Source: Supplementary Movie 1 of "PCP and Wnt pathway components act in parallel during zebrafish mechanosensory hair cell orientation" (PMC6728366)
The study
The authors use zebrafish mutants, staining and live imaging to ask what planar cell polarity (PCP) genes and Wnt pathway genes do in orienting the mechanosensory hair cells of lateral line organs (neuromasts). Neuromasts in the trunk are deposited by migrating groups of cells called primordia, including primordium II (primII).

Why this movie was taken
It shows the normal behaviour of a hair cell progenitor, as a reference. A wild-type Tg(cxcr4b:H2A-EGFP) fish of about 55 h post fertilization is filmed during primII migration; green is a histone fusion that marks nuclei. Single panel, live confocal imaging of an anaesthetised fish in agarose at 28 °C. A yellow dot and arrowhead mark a hair cell progenitor; cyan and magenta (called purple by the authors) dots and arrowheads mark hair cells followed later. One frame every 5 min, 0 to 220 min on the printed clock. Scale bar 3 µm. The body axes are not labelled in the frames.

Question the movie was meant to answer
How do a hair cell progenitor and the cells it gives rise to behave over time within the surrounding tissue?

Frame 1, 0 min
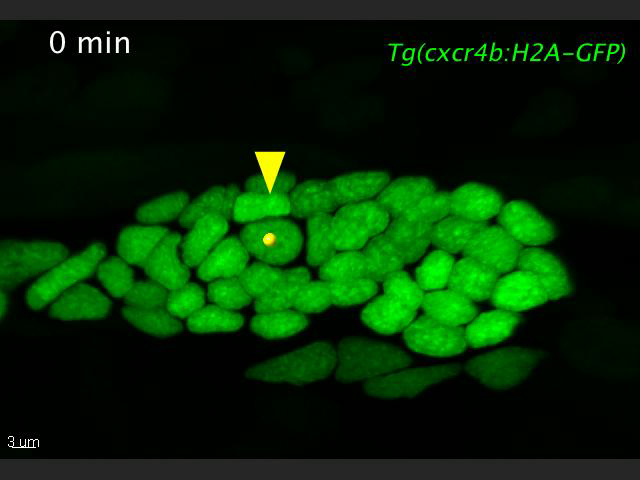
The second lateral line primordium (primII) is a cohesive group of epithelial cells that travels along the trunk and leaves behind neuromasts, the organs that sense water flow. From other work, chemokine signalling through receptors including Cxcr4b guides the migration, while Fgf signalling gathers cells into rosettes. In each forming neuromast, Atoh1a and Notch-mediated lateral inhibition single out a hair cell progenitor amid future support cells. That progenitor typically divides once into two sister hair cells, which end up with opposite hair bundle orientations. This wild-type movie asks how the progenitor and its daughters move among their neighbours, the baseline for judging PCP and Wnt mutants. H2A-EGFP reports nuclear position, shape and chromatin state, but not membranes or bundle polarity.

The marked progenitor is still in interphase: its chromatin is diffuse, within a large, rounded nucleus dimmer than many of its neighbours. Smaller or elongated nuclei pack around it, consistent with a forming neuromast, though rosettes cannot be confirmed without membranes. The sparse, stretched nuclei at one end are probably trailing cells, which would put the leading edge at the opposite, compact end. The dim, flattened nuclei alongside may be interneuromast cells left by the first primordium. One still frame cannot show migration.

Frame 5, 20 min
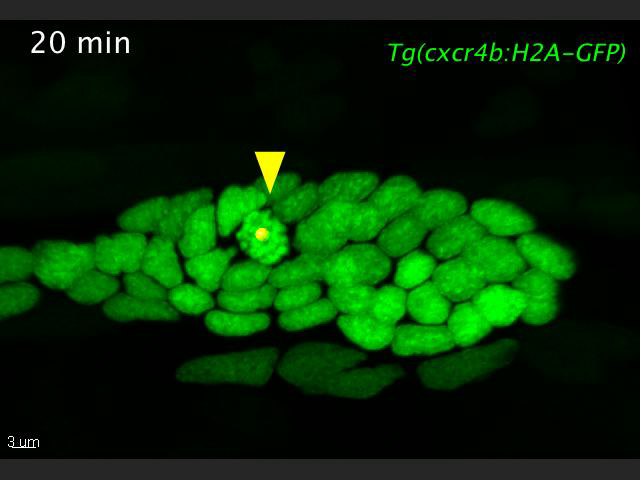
The progenitor has entered mitosis, the division expected to produce its two sister hair cells. Its chromatin was still mostly diffuse at 5 min, turned coarse and clumpy by 10 min, and is now a knobbly mass of condensed chromosomes. No metaphase plate is visible, so the cell is in late prophase or prometaphase, and the division axis cannot yet be read. H2A-EGFP brightens here because compaction concentrates the histones, not because the gene is more active.

The dark rim around the chromosomes is probably the cytoplasm of a rounding cell. The neighbour whose nucleus lay flattened against the progenitor now sits toward its trailing side and is less flattened, as if making room.

The dim flattened nuclei slip roughly 5-8 µm toward the trailing end relative to primII, the rearmost most, so they also spread apart. If they are otherwise stationary, primII is advancing compact end first, which supports the earlier guess; its apparent stillness then implies the view follows it.

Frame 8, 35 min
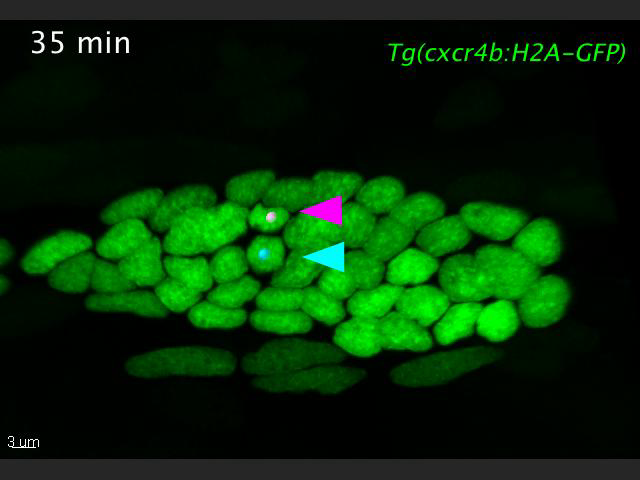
The progenitor has divided into its two sister hair cells. At 25 min its chromosomes were still a knobbly, unseparated mass; by 30 min two compact chromatin masses stood about 5 µm apart across a dark, probably cytoplasmic gap. Sister chromatids therefore separated, pulled by the spindle, within a single 5-min interval. Metaphase fell there too, unless the 25 min mass was already a plate seen face-on. Cytokinesis cannot be seen without a membrane marker.

The division axis lies nearly perpendicular to primII's long axis, so the sisters start side by side across the migration path. In other work, primII neuromasts align their hair bundles dorsoventrally, but bundle orientation is not visible here.

Both sisters are now in telophase or early G1. The cyan-marked nucleus has become rounder and smoother as its chromatin relaxes, while the magenta-marked one stays smaller and irregular. That could be slower decondensation or a tilted nucleus, so it is not evidence of different fates. The sisters sit slightly closer, a little under 5 µm apart. The flattened nuclei slip another 3-6 µm toward the trailing end, consistent with continued migration.

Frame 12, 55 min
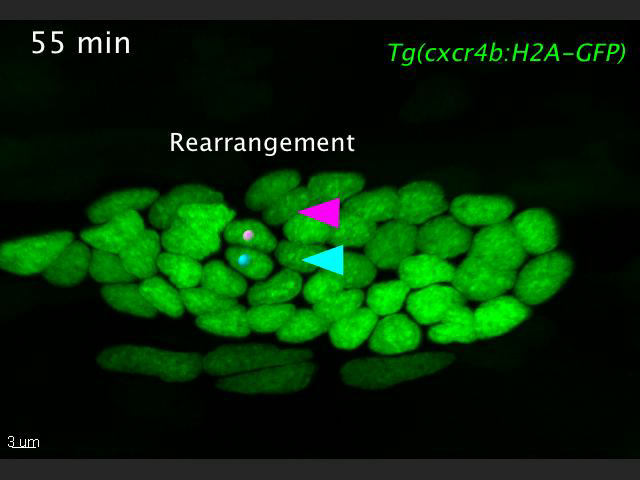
The sister hair cells have returned to interphase and are pairing up, probably extending their shared contact. The magenta-marked nucleus lost its irregular outline by 40 min, so its delay was brief and both sisters now look alike. Their nuclear centres approach from nearly 5 to about 3 µm, most noticeably after 50 min, mainly because the magenta-marked sister moves inward from the flank. Both nuclei now lie elongated, tilted and parallel, as if pressed together. Neighbour crowding or sister adhesion could do this; membranes would be needed to tell.

The authors' "Rearrangement" label marks the start of a positional phase. In other work, sister hair cells first rock against each other, for about 90 min on average, and 57% of pairs then roll past each other and swap places [PMC7806267]. No swap has occurred here; the pair still lies across primII's long axis.

The sisters slip roughly 5 µm trailing-ward past a flank neighbour and, with the trailing cells, lag behind the leading edge. primII is stretching as it advances past the flattened nuclei, possibly preparing for deposition.

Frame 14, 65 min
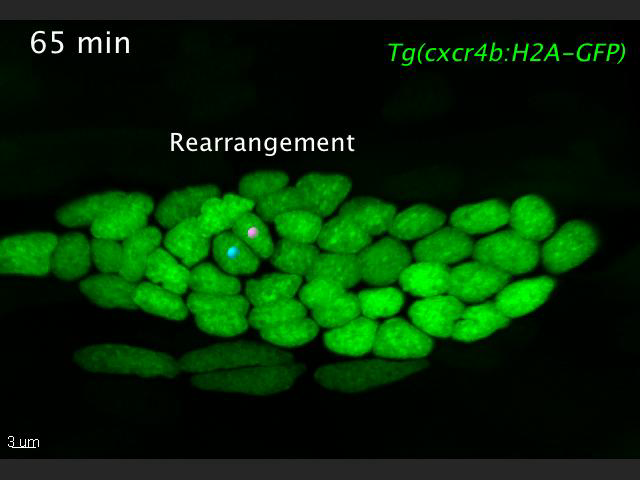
The sister hair cells have begun to rotate around each other. The line joining them, still almost straight across primII at 55 min, turns by about 10-15° by 60 min and about 25° more by 65 min, so the turn may be speeding up. The magenta-marked sister swings toward the leading edge and the cyan-marked one toward the trailing side. Their nuclei stay about 3-4 µm apart and tilt together, so the pair probably turns as a unit around a retained contact. Each sister remains on its original flank, so this is a partial rotation, not a swap.

A bright neighbour nucleus extends along the trailing side, then a lobed nucleus caps the magenta-marked sister's flank. Neighbours may be pushing the pair or filling vacated space, but most do not circulate with it, arguing for local movement, possibly driven by actomyosin.

primII keeps stretching: relative to the flattened nuclei, the leading edge advances roughly twice as far as the sisters.

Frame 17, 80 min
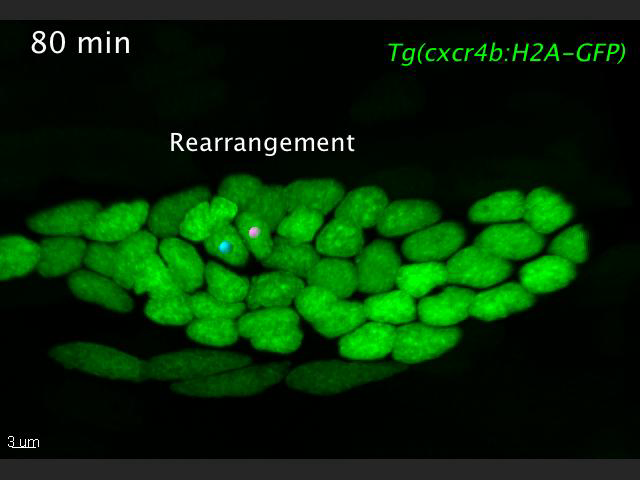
The sister hair cells have turned nearly a quarter turn from their starting arrangement, then partly swung back. Their joining line tilts about 30° further by 70 min and runs almost along primII's axis by 75 min, with the cyan-marked sister trailing and the magenta-marked sister leading. By 80 min it reverses by roughly 20°, mainly because the cyan-marked sister drops back toward primII's midline. The turn therefore slowed and reversed rather than speeding up as I suggested. Neither sister has crossed to the other's flank, so their fates cannot be judged yet.

Their nuclei remain about 4 µm apart, so the pair probably stays in contact. The lobed neighbour slides from the magenta-marked sister to the cyan-marked one's trailing flank and may have pushed it back; fluctuating tension at the sisters' junctions could do the same.

primII advances about 2-3 µm past the flattened nuclei. Flank cells near the front move forward while trailing cells lag, so the group keeps stretching.

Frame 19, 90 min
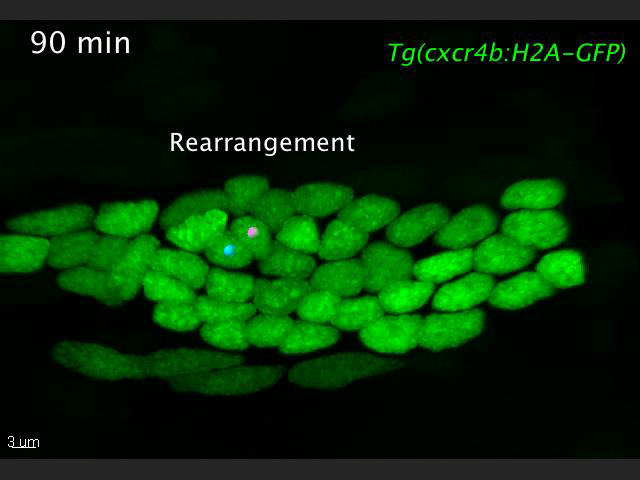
The sister hair cells have stopped turning for now and are settling into an oblique arrangement. Their joining line swings back about 15° more by 85 min, then holds at roughly 40° from primII's long axis. The swing seen by 80 min has thus run out, and no swap has occurred. Their nuclear centres come within about 3 µm before easing apart slightly, and both nuclei become rounder, probably because pressure from neighbours has relaxed. The lobed neighbour shifts toward the trailing side, away from the magenta-marked sister, while the dark gap beside the pair closes.

The sisters barely move relative to the flattened nuclei, whereas cells in the leading half advance about 3 µm. Overlapping nuclei between them spread apart without condensing, so stretching explains this better than division. The sisters' group is probably starting to be deposited. The foremost nuclei are cut off at the edge of the imaged volume, so their disappearance is not evidence of cell death.

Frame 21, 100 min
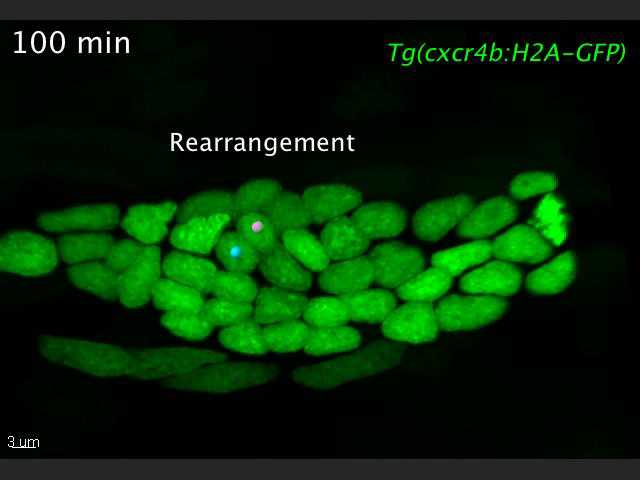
A cell at the leading edge of primII has entered mitosis. Its chromatin is diffuse at 90 min, clumped into condensing chromosomes by 95 min and gathered into a ragged plate by 100 min, in late prometaphase or early metaphase. The plate lies almost across primII's long axis, so this cell will probably divide along the migration path, unlike the progenitor. In other work, proliferation in the Wnt-active leading region helps replace cells lost to deposited neuromasts; this division probably adds migrating cells rather than hair cells.

The sister hair cells turn back roughly 10° more by 95 min, then hold near 50° from primII's axis, about 4 µm apart. The pause was therefore brief, and they have partly returned toward their birth arrangement without swapping. Two leading-side neighbours become slender and tilted against the pair, suggesting local squeezing or reorganisation.

Leading cells gain another 2 µm or so on the sisters. A gap opens between the flattened nuclei too, so they are not a strictly fixed reference.

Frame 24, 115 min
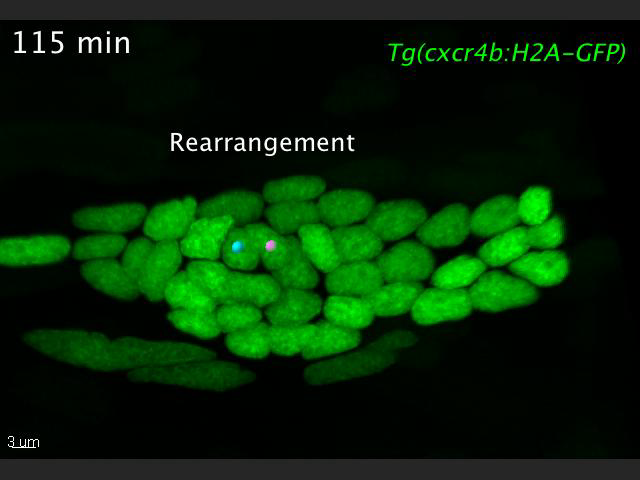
The sister hair cells resume rotating and complete a second near quarter turn. Until 105 min they keep returning toward their birth arrangement, reaching about 65-70° from primII's long axis. They then reverse, to about 50° by 110 min and almost parallel to the axis by 115 min, with the magenta-marked sister leading. This is the fastest turn so far, nearly 50° in 5 min. Both sisters shift, and their nuclei stay 3-4 µm apart, suggesting a maintained contact that can turn either way. They meet at the midline, but no swap has occurred.

The sisters' surroundings are compacting, because some trailing cells gain 2-3 µm on them, probably as the neuromast consolidates.

The leading-edge cell has probably divided: its ragged plate becomes a compact chromatin bar displaced trailing-ward by 110 min, then a bright, rounded nucleus by 115 min. Its presumed sister probably lies beyond the imaged volume. This supports division along the migration path.

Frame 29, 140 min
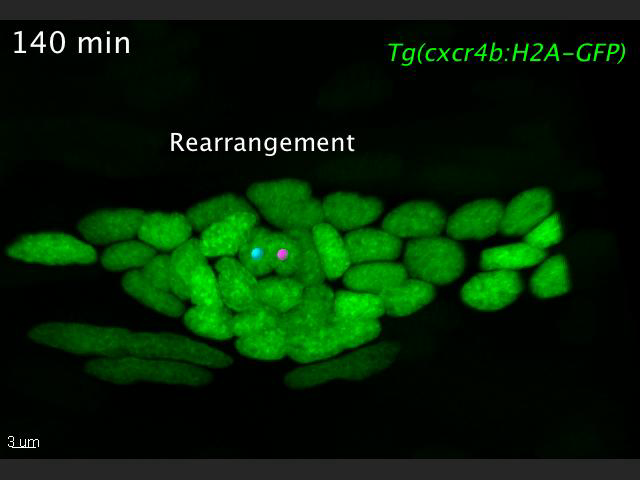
The sister hair cells turn both ways and, for the first time, have occupied both sides of each other. The magenta-marked sister swings away from the flattened nuclei, apparently back toward the birth arrangement, and the pair lies almost across primII by 125-130 min. By 135 min the tracking places it on the opposite side of the cyan-marked sister, a turn of roughly 115°. It then swings back, so that by 140 min it leads again, with the pair parallel to the axis. Their nuclei close to about 2.5 µm and overlap before this jump, so the pair may have tumbled partly in depth. Because the nuclei look alike, the crossing rests on the authors' tracking, and it has not settled into a stable swap.

primII is separating along its length: front cells advance about 4-6 µm and the sisters about 2 µm, opening a gap on the flank near the flattened nuclei. The sisters' crowded group is probably being deposited. The bright leading-tip nucleus shrinks to a sliver and vanishes at the imaging boundary, probably having migrated out.

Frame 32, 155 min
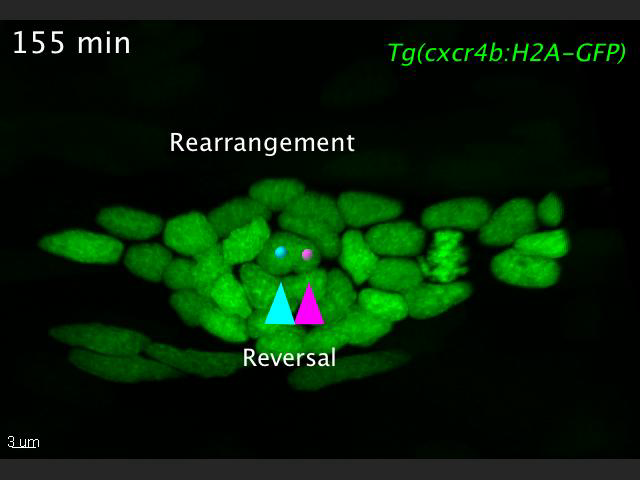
The sister hair cells make one more partial swing and then reverse. Between 140 and 145 min, the magenta-marked sister tilts about 35° toward the flattened nuclei, the side it briefly reached at 135 min. It is back almost in line with primII's axis by 150 min and holds there to 155 min, still leading its sister. The authors' "Reversal" label appears at 150 min, while the sisters lie in this order, so it need not refer to this small return swing. The overlapping nuclei stay about 3 µm apart, so contact is probably retained. The swings are now smaller, but the pair has settled neither in its birth arrangement nor in a full swap.

Ahead of the sisters, another primII cell enters mitosis. Its large nucleus is diffuse at 145 min, mottled by condensing chromatin at 150 min, and by 155 min its chromosomes form a ragged plate with stragglers, in prometaphase. The plate lies across primII, predicting division along the migration path unless the spindle rotates. H2A-EGFP cannot say whether this is a hair cell progenitor or a proliferating support or migrating cell.

The sisters themselves advance about 3 µm past the flattened nuclei, so their group has not stopped. The cells ahead of the dividing one gain a further 1-2 µm and a gap opens in front of it, continuing the separation.

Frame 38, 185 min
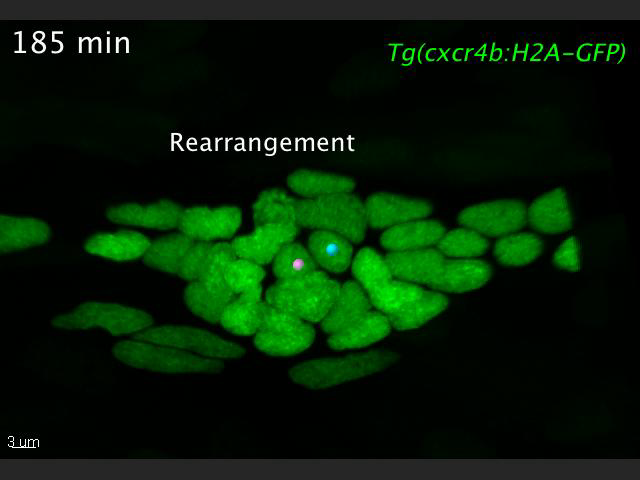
The sister hair cells exchange places along primII's axis. The magenta-marked sister still leads at 155 min, the two tracks nearly coincide at 160 min, and the cyan-marked sister leads from 165 min onward. Because their centres come within about 1 µm in projection, the sisters probably tumbled past each other in depth. The authors' "Reversal" label, shown until 170 min, marks this exchange.

The new order holds to 185 min, 25-30° oblique from 175 min, with each sister now on the flank opposite its birth side. Their nuclei become distinct and reach about 4.5 µm apart, perhaps as the pair relaxes. Identity still rests on the authors' tracking.

The mitotic cell ahead forms a plate by 160 min, enters anaphase by 165 min and has two rounded daughter nuclei by 175 min, confirming division along the migration path. By 185 min, a trailing-flank neighbour's chromatin turns clumpy, probably in prophase.

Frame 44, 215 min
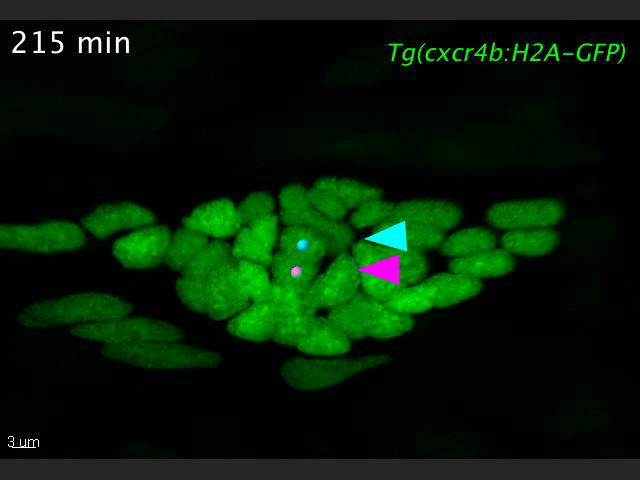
The sister hair cells complete their swap, ending side by side across primII in the reverse of their birth order. Their joining line turns from about 25° off primII's axis to 40° by 190 min, slips back slightly at 195 min, then swings to about 70° by 205 min and holds near 65-75°. The cyan-marked sister now lies away from the flattened nuclei and the magenta-marked one toward them. The pair has held this position for 10 min, so it may be settling, but earlier pauses broke down. Their nuclei stay 3-4 µm apart, suggesting retained contact. Bundle polarity remains unseen.

On the cyan-marked sister's flank, two neighbours divide almost together. The clumpy nucleus is condensed by 190 min and in anaphase by 200 min, confirming prophase at 185 min; the second follows about 5 min later. Both divide along primII, adding four small nuclei beside the pair. They may be support or migrating cells. Their rounding and division overlap the main turn and could have nudged the sisters, but earlier turns occurred without such divisions beside them.

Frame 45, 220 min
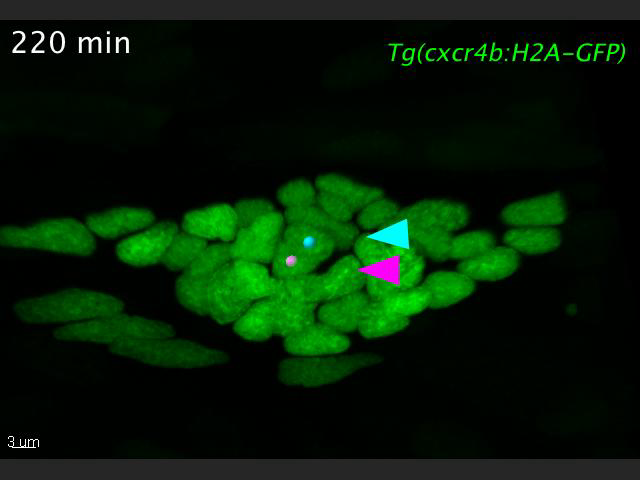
The sister hair cells have not settled: their joining line swings about 30° back within 5 min, from nearly straight across primII to roughly 45° off its long axis. The cyan-marked sister moves toward the leading edge and the magenta-marked one toward the trailing side, partly undoing the last turn. The sisters remain about 3-4 µm apart on their swapped flanks, so the exchange persists, but my "may be settling" reading no longer holds.

The neighbours spread beside the cyan-marked sister while a dark gap opens on the pair's leading side, so local repacking may have let the pair tilt. A nucleus just ahead of the pair turns coarse and brighter, perhaps in early prophase, which one frame cannot confirm. Front cells gain up to about 1.5 µm more, continuing the stretch.

Overall, one progenitor division is followed by nearly three hours of reversible turning and a swap, while most neighbours do not circulate. In other work, sisters fail to rearrange without Notch1a, Emx2 and the polarity protein Vangl2 alter how often and how long they do so [PMC7806267], and Emx2 sets bundle orientation; none of these is visible here.

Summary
PrimII migrates as a cohesive epithelial group while a hair cell progenitor within it produces a sister pair. The progenitor condenses its chromosomes by 10-20 min and divides between 25 and 30 min, nearly perpendicular to the migration path. The sister nuclei return to interphase and draw together by 55 min. The pair then turns back and forth, with near quarter turns at about 75 and 115 min, each followed by a return swing. The tracking shows a brief crossing at 135 min, a lasting exchange of leading and trailing positions between 155 and 165 min, and a nearly complete side-to-side swap by 205-215 min. By 220 min the pair has tilted partly back but remains swapped. The authors describe the magenta-marked sister as starting dorsal, so the swap is dorsoventral and the flattened nuclei lie ventrally.

Meanwhile primII advances past the dim flattened nuclei and stretches, and the sisters' group lags, probably being deposited as a neuromast. Other cells divide near the front and beside the pair. Adhesion and actomyosin could drive the turning, but neither is labelled. In other work it also needs the sisters' microtubule-rich apical protrusions and the polarity protein Vangl2 [PMC7806267].

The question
The movie answers this partly. It clearly shows one progenitor dividing once into two sisters (0-30 min), which stay close, pair (55 min) and turn while most neighbours shift without circulating with them. They end on flanks opposite their birth sides: compare 55 min with 220 min. The 155-165 min frames show the exchange, and 185-215 min its completion across primII.

The crossing rests on the authors' tracking of overlapping, similar nuclei. Sister contact, driving forces and bundle orientation are not visible, and the pair is still moving at the end. This is also one pair in one fish, so it cannot say how often swaps occur; in other neuromasts about 57% of pairs swap [PMC7806267].

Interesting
1. The progenitor divides across primII, whereas the front cell (100-115 min), the cell ahead of the sisters (155-175 min) and two neighbours (190-205 min) divide along it. Progenitors may orient their spindles by a separate cue, while tissue stretch may align the others. I am moderately sure of the axes, but the sample is small, and one daughter of the front cell was not seen. Spindle imaging in many fish, with tension released by laser cuts, would test this.

2. The sisters repeatedly reverse before and after exchanging places, suggesting competing forces rather than a one-way motor. In other work, a rocking phase of about 90 min precedes a roll of about 75 min [PMC7806267]; this pair crosses later, about 130 min after division, and still swings back afterwards. I am confident of the reversals, less so of the cause. Membrane and myosin imaging, acute myosin inhibition, and Notch or Emx2 perturbation could separate intrinsic turning from neighbour pushing.

3. The progenitor nucleus is dimmer than most of the nuclei touching it before division (0 min), although close to the average for primII as a whole, and its daughters are also about average later (155 min). This could mean locally reduced cxcr4b-driven expression, dilution in a large nucleus or greater depth. I am unsure, and it may mean little. Volume-integrated intensity against a ubiquitous histone marker, plus cxcr4b in situ hybridisation, would distinguish these.

